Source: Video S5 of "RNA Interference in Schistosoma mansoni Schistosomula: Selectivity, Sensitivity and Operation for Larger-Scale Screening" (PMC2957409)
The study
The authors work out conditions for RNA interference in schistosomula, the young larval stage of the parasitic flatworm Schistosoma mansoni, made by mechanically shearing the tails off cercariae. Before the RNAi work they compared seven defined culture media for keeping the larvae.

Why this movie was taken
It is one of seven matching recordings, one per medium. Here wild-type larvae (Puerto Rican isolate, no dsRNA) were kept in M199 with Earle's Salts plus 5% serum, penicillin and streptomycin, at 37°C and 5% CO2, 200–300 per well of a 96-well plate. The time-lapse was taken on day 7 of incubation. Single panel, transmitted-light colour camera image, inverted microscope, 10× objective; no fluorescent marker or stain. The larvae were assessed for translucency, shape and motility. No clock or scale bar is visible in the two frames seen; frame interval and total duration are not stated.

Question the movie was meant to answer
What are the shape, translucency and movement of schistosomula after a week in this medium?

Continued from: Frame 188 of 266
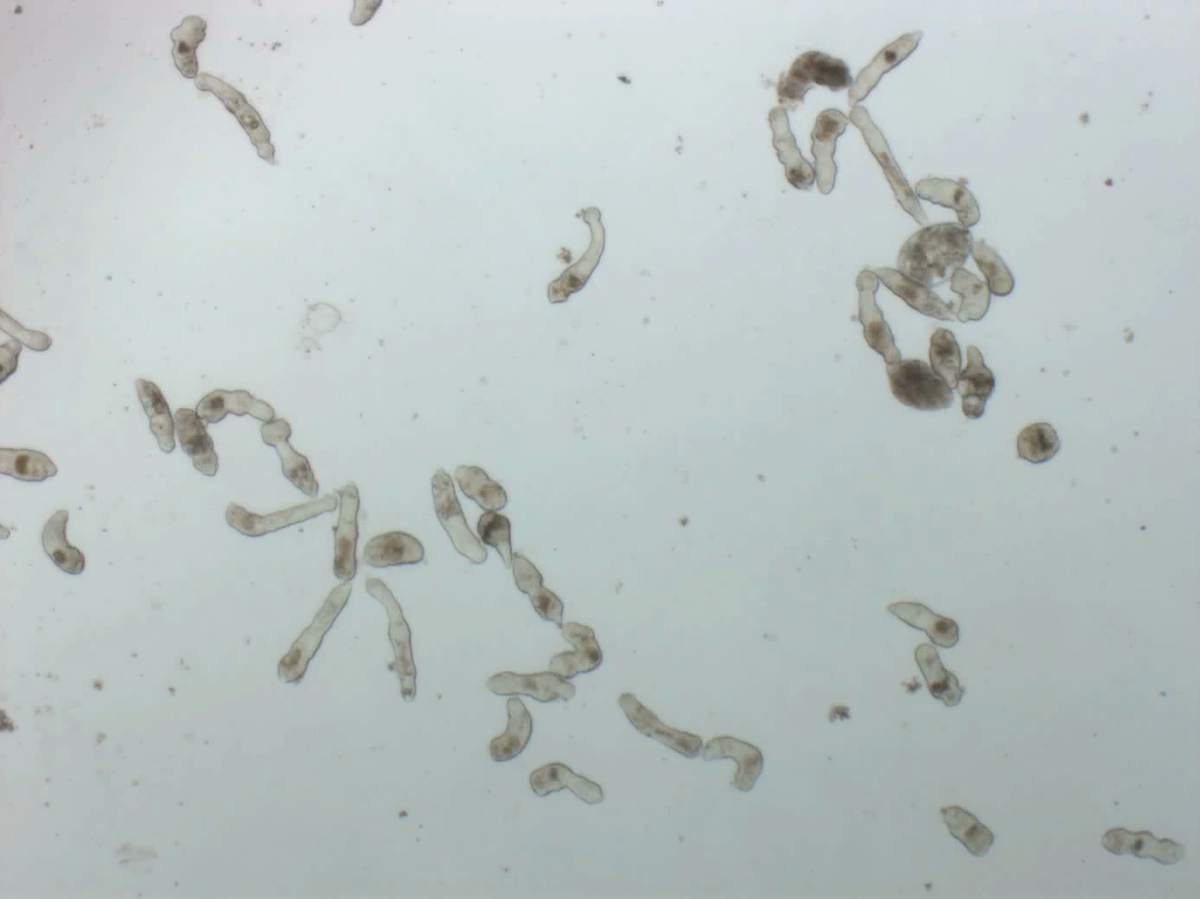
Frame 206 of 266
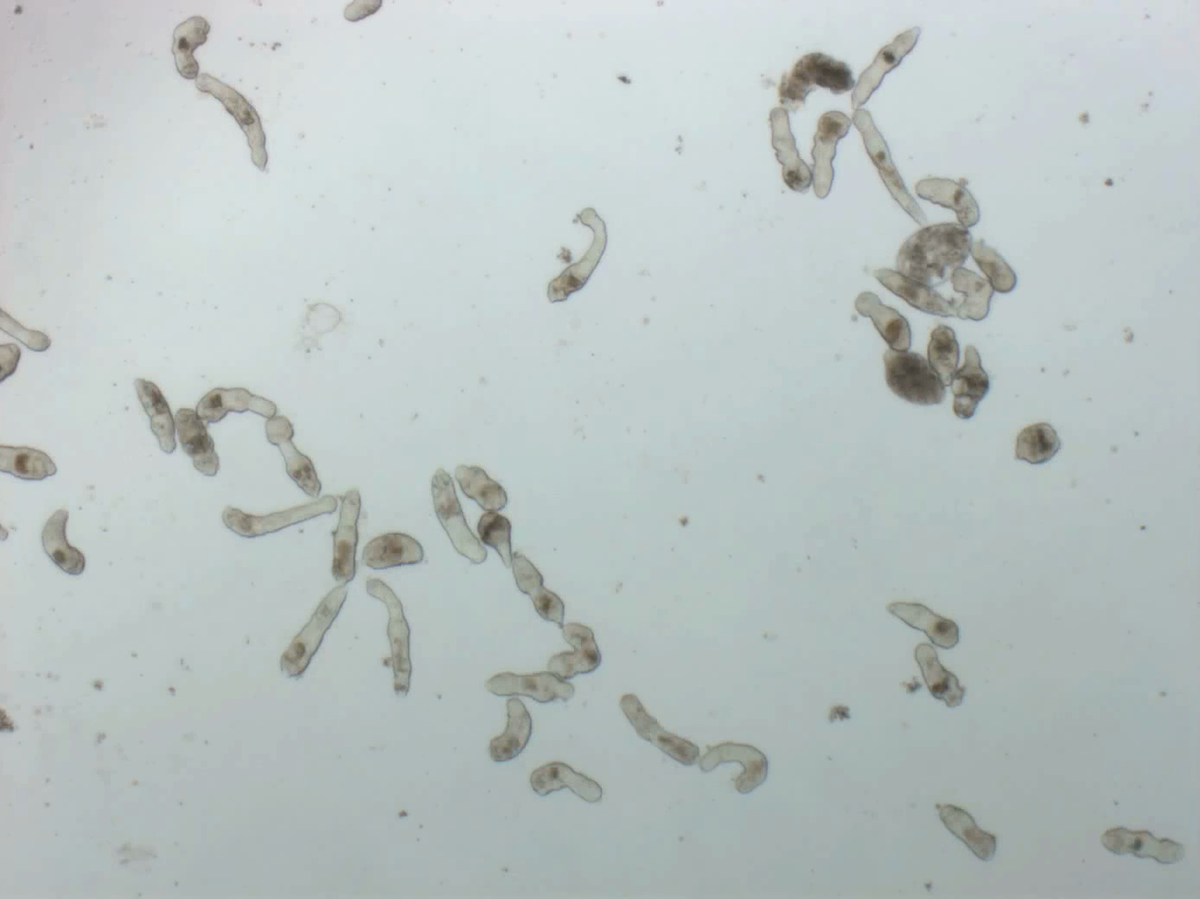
The larva touching the lower dark granular body retracts abruptly, the fastest whole-body shortening so far. It holds its long, narrow-necked pose for nearly the whole interval, then loses about 30% of its length in two to three frames and thickens around its dark contents, and its free end pulls away from the neighbour it was touching. Longitudinal muscle along most of the body probably fires together while circular muscle gives way, so this slow-moving larva can still contract quickly, about as abruptly as the isolated larva hooked its tip. Its other end stays against the granular body, which shifts slightly with little change in shape; that looks like passive movement by sticking or a tug, not a sign of life.

Other strokes are slower. The bent larva of the lower pair gradually tightens its hook, the stubby one near the lower edge lengthens by about a fifth and thins, and the slender member of the far pair smooths into a longer body. The isolated larva's tip bends part-way again late on, suggesting another turn of its cycle. Larvae in the star and chain change little.

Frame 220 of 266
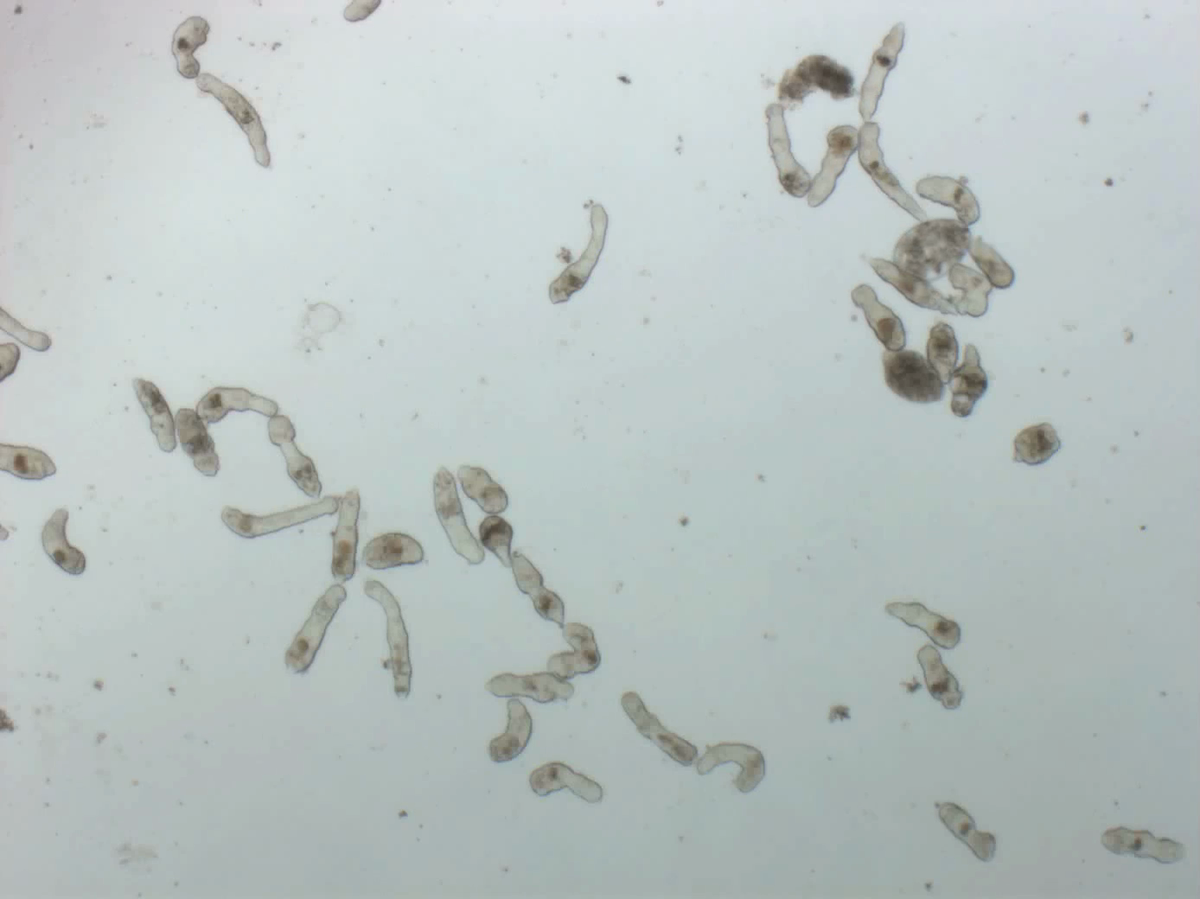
The larva touching the lower dark granular body now extends again, and much more slowly than it retracted. It tightens a little further at first, then its pale free end reaches outward and narrows into a neck while its dark-filled end stays at the contact. Circular muscle is probably squeezing it long again as longitudinal muscle relaxes, so the abrupt retraction was a recoverable stroke and not a collapse. Repeated shortening and lengthening is the usual movement of cultured schistosomula (PMC3894222).

In the upper cluster, the long slender larva shortens by about a tenth, thickens and bows, mostly late on. The larva above it swings more upright as their meeting point shifts away from the crumpled body, so a pull through sucker grip or adhesion is possible, though each could be moving itself. The larva beside them tilts as well: its dark-filled upper end follows the meeting point, while its lower end stays against the curved larva on its other side.

The isolated larva opens its tip again, supporting repeated bend-and-extend cycles at that end. At the base of the star, a larva shortens slightly and forms a small knob at its upper end. The isolated rounded larva pushes its pale lobe out again, while the swollen granular bodies stay inert.

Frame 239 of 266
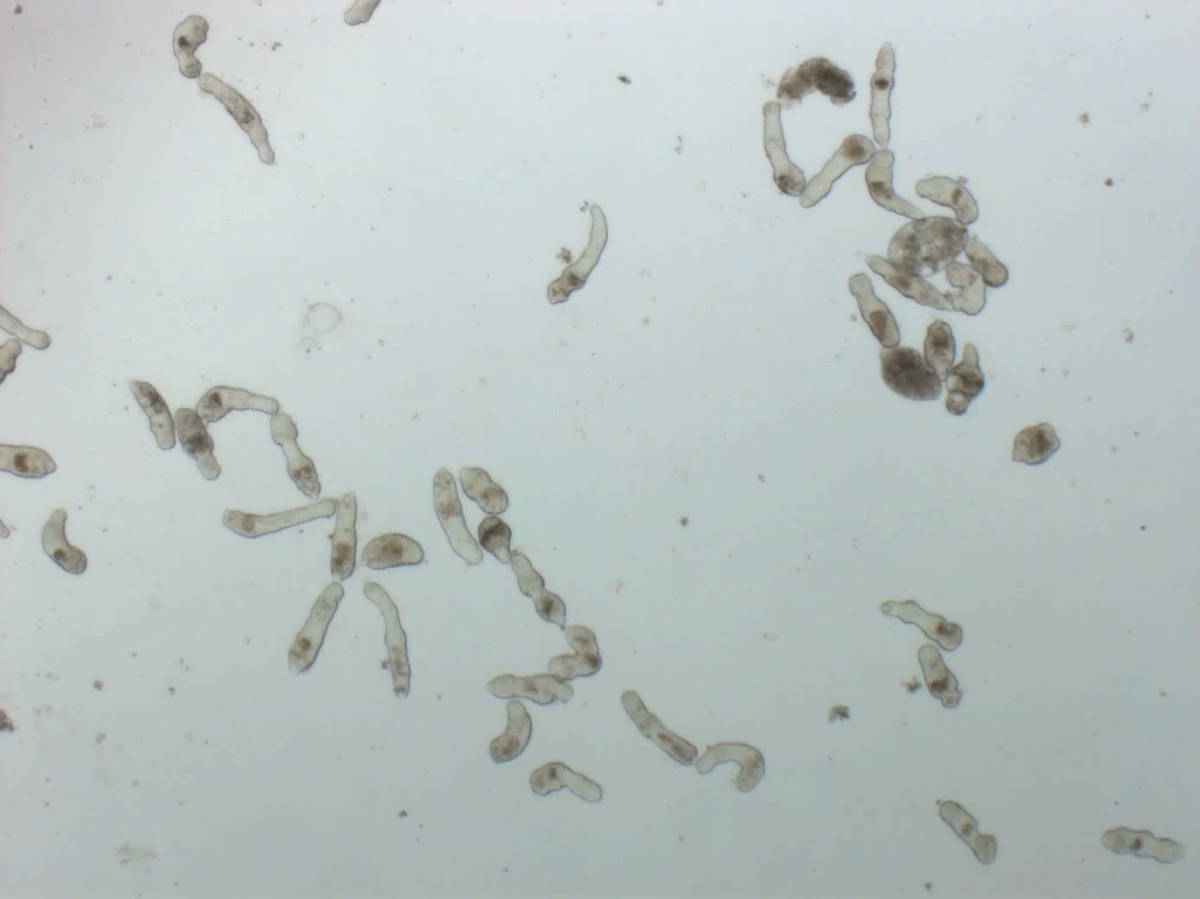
The long slender larva in the upper cluster is shortening again, and this time its neighbour seems to be towed. It gradually draws its upper end down, loses about a fifth of its length and bows into a thicker body, with its lower end staying at the swollen granular body. Longitudinal muscle, more active on one side, probably drives this. The larva above swings upright and its whole body slides the same way without shortening, keeping its end at the meeting point. That favours a mechanical link, by sucker grip or sticking, over two independent movements, though it does not prove one.

The larva beside them lengthens slightly and tilts as its dark-filled end follows the same junction. The larva touching the lower dark granular body keeps lengthening and has now won back about two thirds of what it lost. In the arched chain leading into the star, the bead at one larva's upper end softens, suggesting that its constriction is relaxing. Most larvae in the star and chain change little, and the granular bodies show no shape change of their own.

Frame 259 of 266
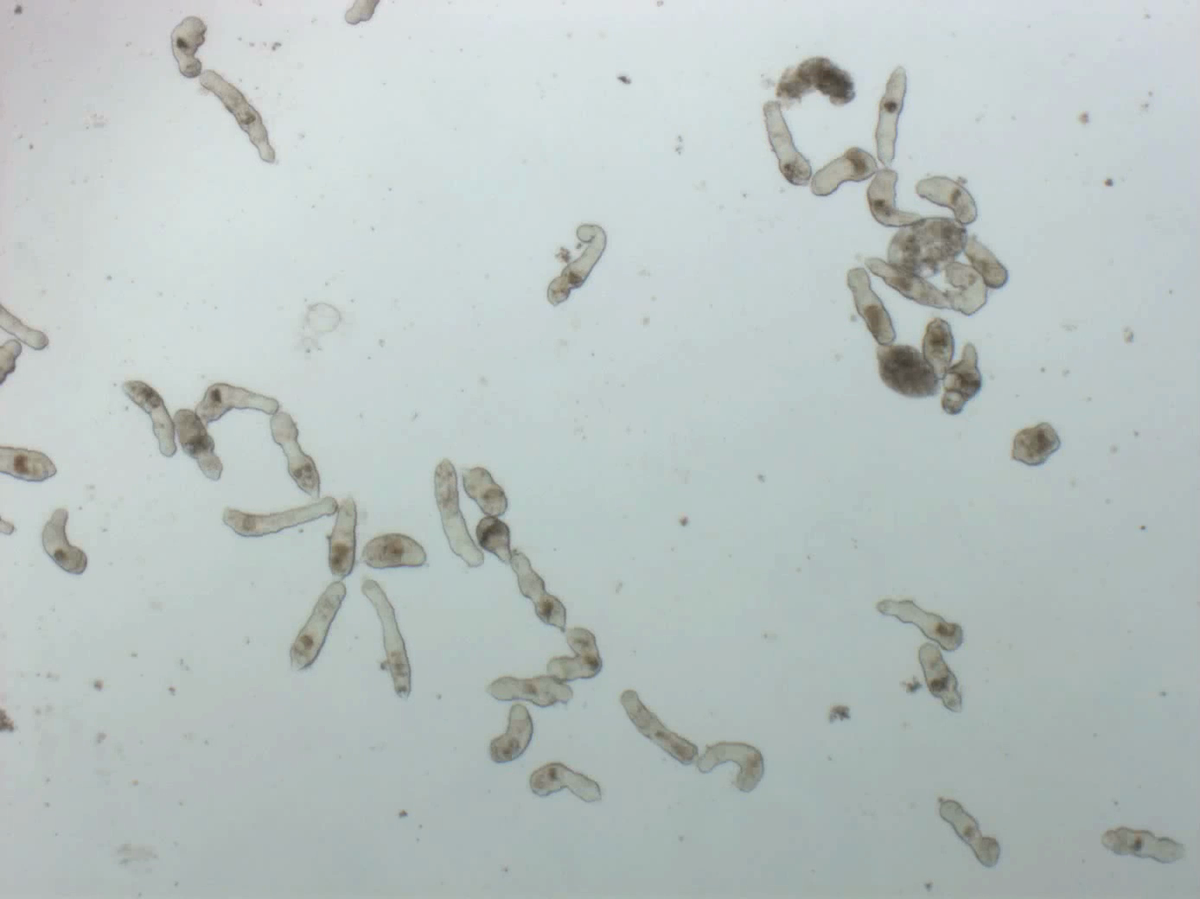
The isolated larva hooks the same end again, in its tightest bend yet. It first stretches to its greatest length while a waist closes around its dark-patched end, which turns slightly. Then, late on, its pale tip folds over and rolls into a tight curl in about three frames, as abruptly as in its first hook. Longitudinal muscle on the inner side probably shortens at the free end while circular muscle holds the waist near the base, so the two ends of one worm act separately.

In the upper cluster, the bowed larva at the swollen granular body keeps drawing its upper end down by bending more rather than shortening much, and the larva above slides after it with little change in shape. This continued following strengthens the case for a mechanical link, though it does not separate sucker grip from adhesion. The larva beside them first tilts gradually, then late on shortens and thickens, probably by its own longitudinal muscle.

The larva beside the chain lengthens slightly, the outermost larva of the arched chain stretches and swings outward, and the slender member of the far pair looks beaded again, consistent with reversible circular tone. Most others and the granular bodies keep their shape.

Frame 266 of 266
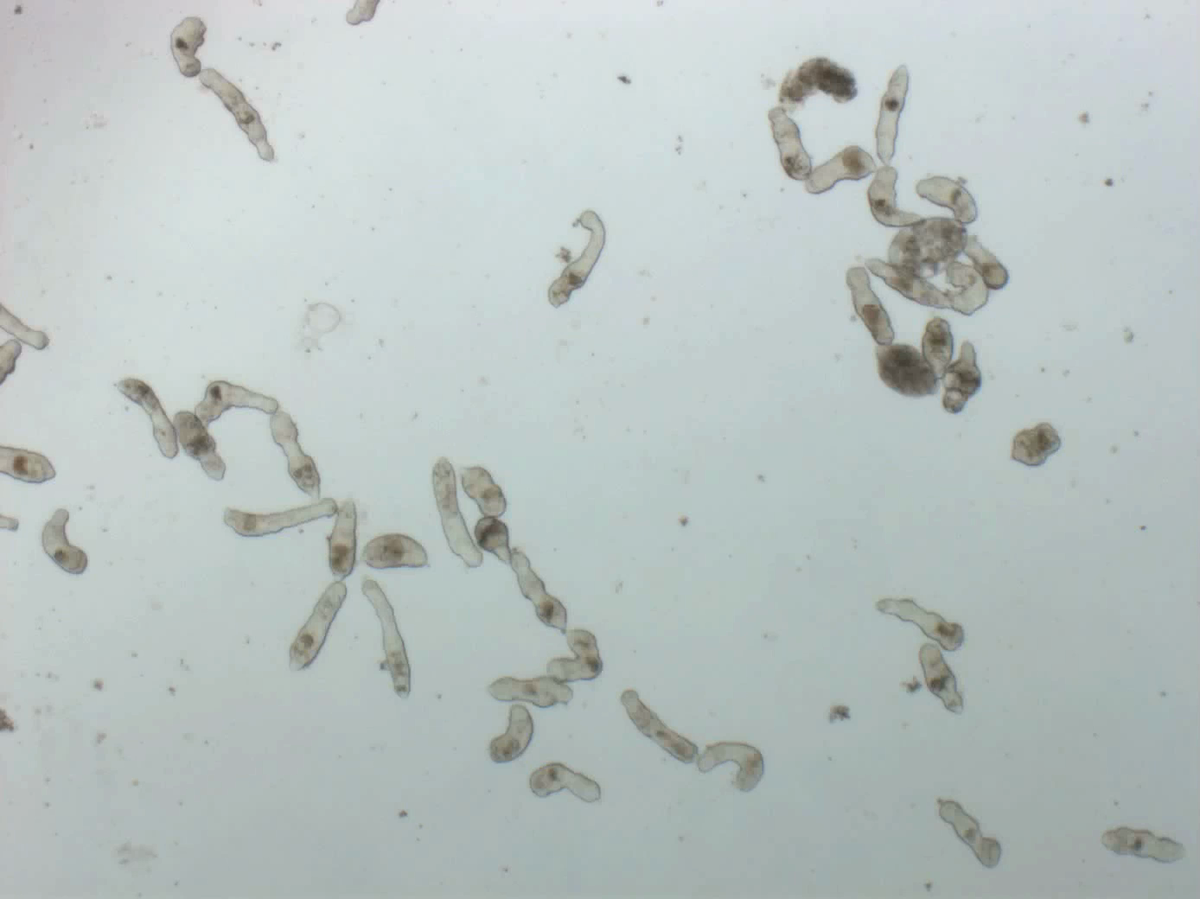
The isolated larva is already undoing its tight curl: the rolled tip loosens step by step into an open hook while the dark-patched end stays put. This release looks slower than the abrupt bend before it, probably because longitudinal muscle on the inner side relaxes as circular muscle and body-wall recoil reopen the tip.

In the upper cluster, the curved larva whose upper end lies below the dark, crumpled body shortens slightly and gains shallow waists, drawing that end a little away from it; combined longitudinal and local circular contraction would do this. The outermost larva of the arched chain stretches a little further outward. Most others hold their pose, and the swollen granular bodies stay inert.

Taken together, after a week in this medium most larvae are translucent, with shapes that vary partly because they contract and recover. Their motility is slow, uneven and mostly on the spot, with a minority apparently dead or dying. Ranking this medium would need the six matching movies.

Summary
Schistosomula change shape by working body-wall muscle around a deformable body: circular fibres probably squeeze it long and thin, while longitudinal fibres shorten or bend it. Frame interval is unknown, so times are frame numbers. By frames 35–59, larvae were already bending, forming waists and smoothing them out, each on its own schedule. The larva at the base of the star straightened by 84, bent again by 106 and reopened by 133, so its kink was contraction and not deformity. The isolated larva hooked its free end at 153–156, reopened by 188, bent part-way at 203–206, and hooked most tightly at 255–258 before loosening at 266. The larva touching the lower dark granular body lost about 30% of its length at 203–206, then slowly won back about two thirds of the loss by 239. In the upper cluster, one larva shortened by about 30% from 206–239 and then bowed further to 259, while the larva above slid after it. Few larvae travelled far, and the swollen granular bodies showed no shape change of their own.

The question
After a week in M199 plus serum, most larvae are translucent, with smooth outlines and compact dark contents. Shapes range from slender to curved, waisted or stout, partly because larvae contract and recover (frames 1, 84, 160, 220). Movement is mostly slow, uneven between individuals and nearly on the spot, with occasional quick strokes (153–156, 203–206 and 255–258). Repeated shortening and lengthening is the usual movement of cultured schistosomula (PMC3894222). A few swollen or crumpled dark bodies are probably dead or dying. The movie answers shape, translucency and the pattern of movement clearly for this field, but speed only partly, because there is no clock or scale. As a rough comparison with three matching recordings, larval outlines changed by about 8% of body area per 10 frames here, against 18% in Basch 169, 5% in F-12 and 4% in RPMI. These are single fields and the frame intervals are not stated, so this is no firm ranking, and the movie cannot show change since day 0.

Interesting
1. Contraction is faster than recovery in two larvae. The isolated larva hooks in about three frames (153–156, 255–258) but needs some thirty to reopen after the first hook; the larva at the lower granular body retracts in two to three frames and is still lengthening thirty frames later. Active longitudinal shortening may be followed by slower circular squeezing or elastic recoil. Fairly sure of the asymmetry, unsure of the cause. Test: track body length and curvature at a known frame rate, with and without drugs that alter muscle tone.

2. A shortening larva seems to tow its neighbour (206–259). Larvae may be joined by sucker grip or sticky surfaces. Fairly sure of a link, unsure of its cause. Test: image contacts at high magnification and compare live–live with live–killed pairs, including larvae with paralysed muscle.

3. The isolated rounded larva, which had a small tip from the start, became lobed by 106, more so by 133, smoothed by 188 and lobed again from 220, so roundness alone may misclassify live larvae as dead. Fairly sure it is alive, because the granular bodies did not do this; osmotic or passive change is less likely. Test: follow rounded larvae for hours, then apply a viability stain.

